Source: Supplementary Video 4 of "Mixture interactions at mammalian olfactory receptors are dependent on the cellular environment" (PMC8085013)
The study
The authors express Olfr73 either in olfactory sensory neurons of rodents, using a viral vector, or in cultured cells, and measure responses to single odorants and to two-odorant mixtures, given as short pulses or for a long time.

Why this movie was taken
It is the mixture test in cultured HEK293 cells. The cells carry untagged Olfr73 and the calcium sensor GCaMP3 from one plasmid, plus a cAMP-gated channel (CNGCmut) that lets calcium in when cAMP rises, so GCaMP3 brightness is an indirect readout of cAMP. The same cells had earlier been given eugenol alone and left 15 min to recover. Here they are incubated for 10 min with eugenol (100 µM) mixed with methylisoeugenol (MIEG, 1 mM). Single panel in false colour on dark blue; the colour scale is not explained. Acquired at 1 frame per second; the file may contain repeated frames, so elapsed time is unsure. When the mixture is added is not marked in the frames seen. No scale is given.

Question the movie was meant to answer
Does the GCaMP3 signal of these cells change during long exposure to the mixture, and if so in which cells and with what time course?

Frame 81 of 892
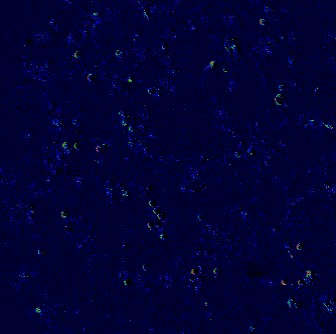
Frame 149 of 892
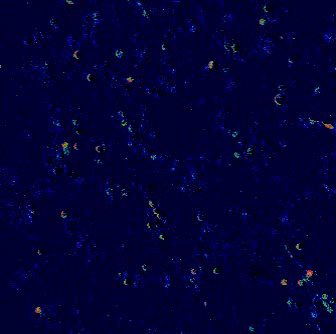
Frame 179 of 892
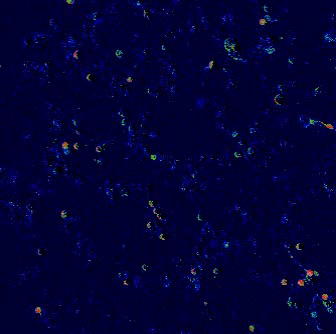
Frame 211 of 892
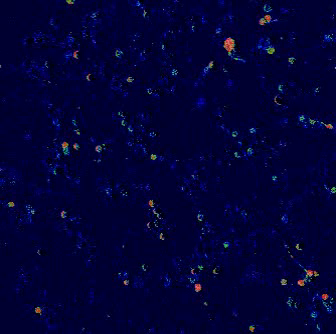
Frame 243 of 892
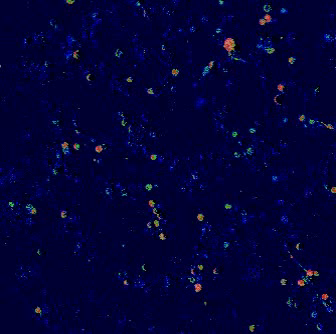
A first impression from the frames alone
Early responders split into cells that sag early and cells that outlast most others. Seen: the lower-left cell, the right-edge cell and the left centre-left cell are among the first to fill, but they weaken well before the general decline. The lower-rim cell and part of the lower-right cluster also start early, yet remain bright long after frame 683. Inference: with one cAMP rise and fall and a fixed threshold per cell, the earliest cells should be the last to switch off. The second group fits that rule and the first breaks it. The sagging cells may therefore adapt through receptor desensitisation, phosphodiesterase or calcium feedback, even if washout ends the response in the others. This gives a way to separate washout from adaptation within one recording.

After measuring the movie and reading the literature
Some early-responding cells dim before the odour response ends
In one recording of odour-treated cultured cells, five of the ten cells that lit up first dimmed during the exposure while most others stayed bright, but this link was absent in the earlier recording of the same cells and the dimming went with small shifts in the cells' images.

The first reader saw that some cells that light up first fade early while other early cells stay bright, and suggested that the faders adapt. The cause is untested: the movie has no odour mark, raw signal, focus record, inhibitor or forskolin run. Two measurements also went against the idea. On-time and off-time are unrelated over all cells in both movies (rho 0.21 and -0.04), and all nine fading cells in S4 also shift in their images (median 1.0 px against 0.2 px).

The fading itself is seen. The lower-left, right-edge and left-pair cells are on at frames 85, 97 and 127 and lose 39%, 74% and 54% of their level, while three lower-right cells, on at 133-151, lose almost nothing. Fading survives in a larger box in 9 of 9 cells. Two details need correcting: the lower-rim cell is not early (16 cells precede it), and the lower-left cell dims but switches off with the population.

In S4, 5 of the 10 earliest cells fade against 4 of 34 others. In S3, the same field under eugenol alone, it is 1 of 10 against 11 of 65. The early-fading link is therefore seen in one recording only. Fading cells are dimmer in both. Without them a weak early-on, late-off trend appears, but in S3 it does not survive allowing for amplitude.

Cells can be matched between movies. Onset order is conserved (rho 0.72). Three of seven S4 faders fade again in S3, against 1 of 29 others, which suggests a partly stable cell property. The lower-left and left-pair cells do not: they hold a plateau in S3, and in S4 start 156 and 152 frames earlier, against a median of 57. The left-pair cell also flickers in S3 before any general response. Figure 6B places the odour at about 125 s. I infer that these two were partly active before the mixture acted; movie and figure clocks differ, and for faders as a group the advance is not clear (p 0.10).

Movement or focus is a serious rival, though a fading cell that leaves its crescent behind would shift its own centroid. Adaptation remains possible, most of all in the three repeating cells.

The paper plots only the 26-cell average; Supplementary Figure S2B shows varied single-cell decay for another receptor and a short pulse. What is left as new is a per-cell count, not a mechanism. The recording cannot separate washout from adaptation.

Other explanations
1. Movement, rounding or local focus on a start-referenced display (about 0.3). For: 9 of 9 S4 saggers shift >=0.58 px, others 0.2 px median; rest-bright cells become crescents in both movies. Against: the signal also falls in a 9x9 box in 9 of 9; 6 of 12 S3 saggers shift <0.5 px; a fading cell leaves its crescent behind, which moves the centroid by itself. Cause and consequence cannot be separated here.

2. Adaptation in some cells: receptor desensitisation, phosphodiesterase or calcium feedback (about 0.25; the first reader's idea). For: neighbours stay flat; 3 of 7 matched saggers repeat vs 1 of 29; dim early cells sag more in both movies. Against: 4 of 7, including two of the three named cells, do not sag under eugenol alone. MIEG or carry-over from the first exposure could cause that; untested.

3. Display or sensor compression hiding sag in bright cells (about 0.1 as sole cause of the split). For: saggers are dimmer in both movies. Against: some non-saggers plateau at the same level (LR4 near 5.8, lower-left near 6).

4. Bleaching or lamp drift (under 0.05). Against: most cells are flat to about frame 700 and background is steady.

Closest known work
PMC8085013 (source, opened): nearest. Same recordings as averages; S2B shows cell-to-cell decay differences for another receptor and a short pulse. Left as new: only the per-cell count of fading during a 10-min exposure (9/44 and 12/75) and its partial repeat.
PMC9369311 (opened in passages): HEK293 with cAMP-sensitive CNGA2 and GCaMP3 or Fluo-4. Same readout logic; about onset in seconds, not fading over minutes.
PMC7198493 (opened in passages): prolonged cAMP causes calmodulin-dependent CNG adaptation in neurons; treats CNGA2 as suitably insensitive to that feedback in its HEK293T test. Bears on mechanism only.
PMC3169605 (opened in passages): cAMP and phosphodiesterases in HEK293 populations.
PMC12341962 (abstract opening only): calcium oscillations of changing shape in HEK293 cells lacking SOCE.

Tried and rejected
- Global on/off law by half-max or fixed thresholds: none in either movie.
- Early cells sag more: first 15% in S4 0.39 vs 0.05 (p 0.024), but S3 0.11 vs 0.10 (p 0.62), where early cells go off later (863 vs 781, p 0.023). Ten earliest: 5/10 in S4, 1/10 in S3.
- Saggers earlier than others: S4 149 vs 227 (p 0.001), S3 249 vs 283 (p 0.08).
- Advance between movies as predictor of sag: rho -0.02; group test p 0.10.
- Displacement as irrelevant: rejected, shift and sag go together.
- Aligning movie to figure by the dip near 293 s in the green trace: no such dip in the movie.
- Frame-difference jumps as solution-change markers: they recur every 12 frames, as keyframes would.
- Trend limited to cells off after 640: S4 rho -0.39 (p 0.018), S3 -0.22 (p 0.065); selects on the outcome.

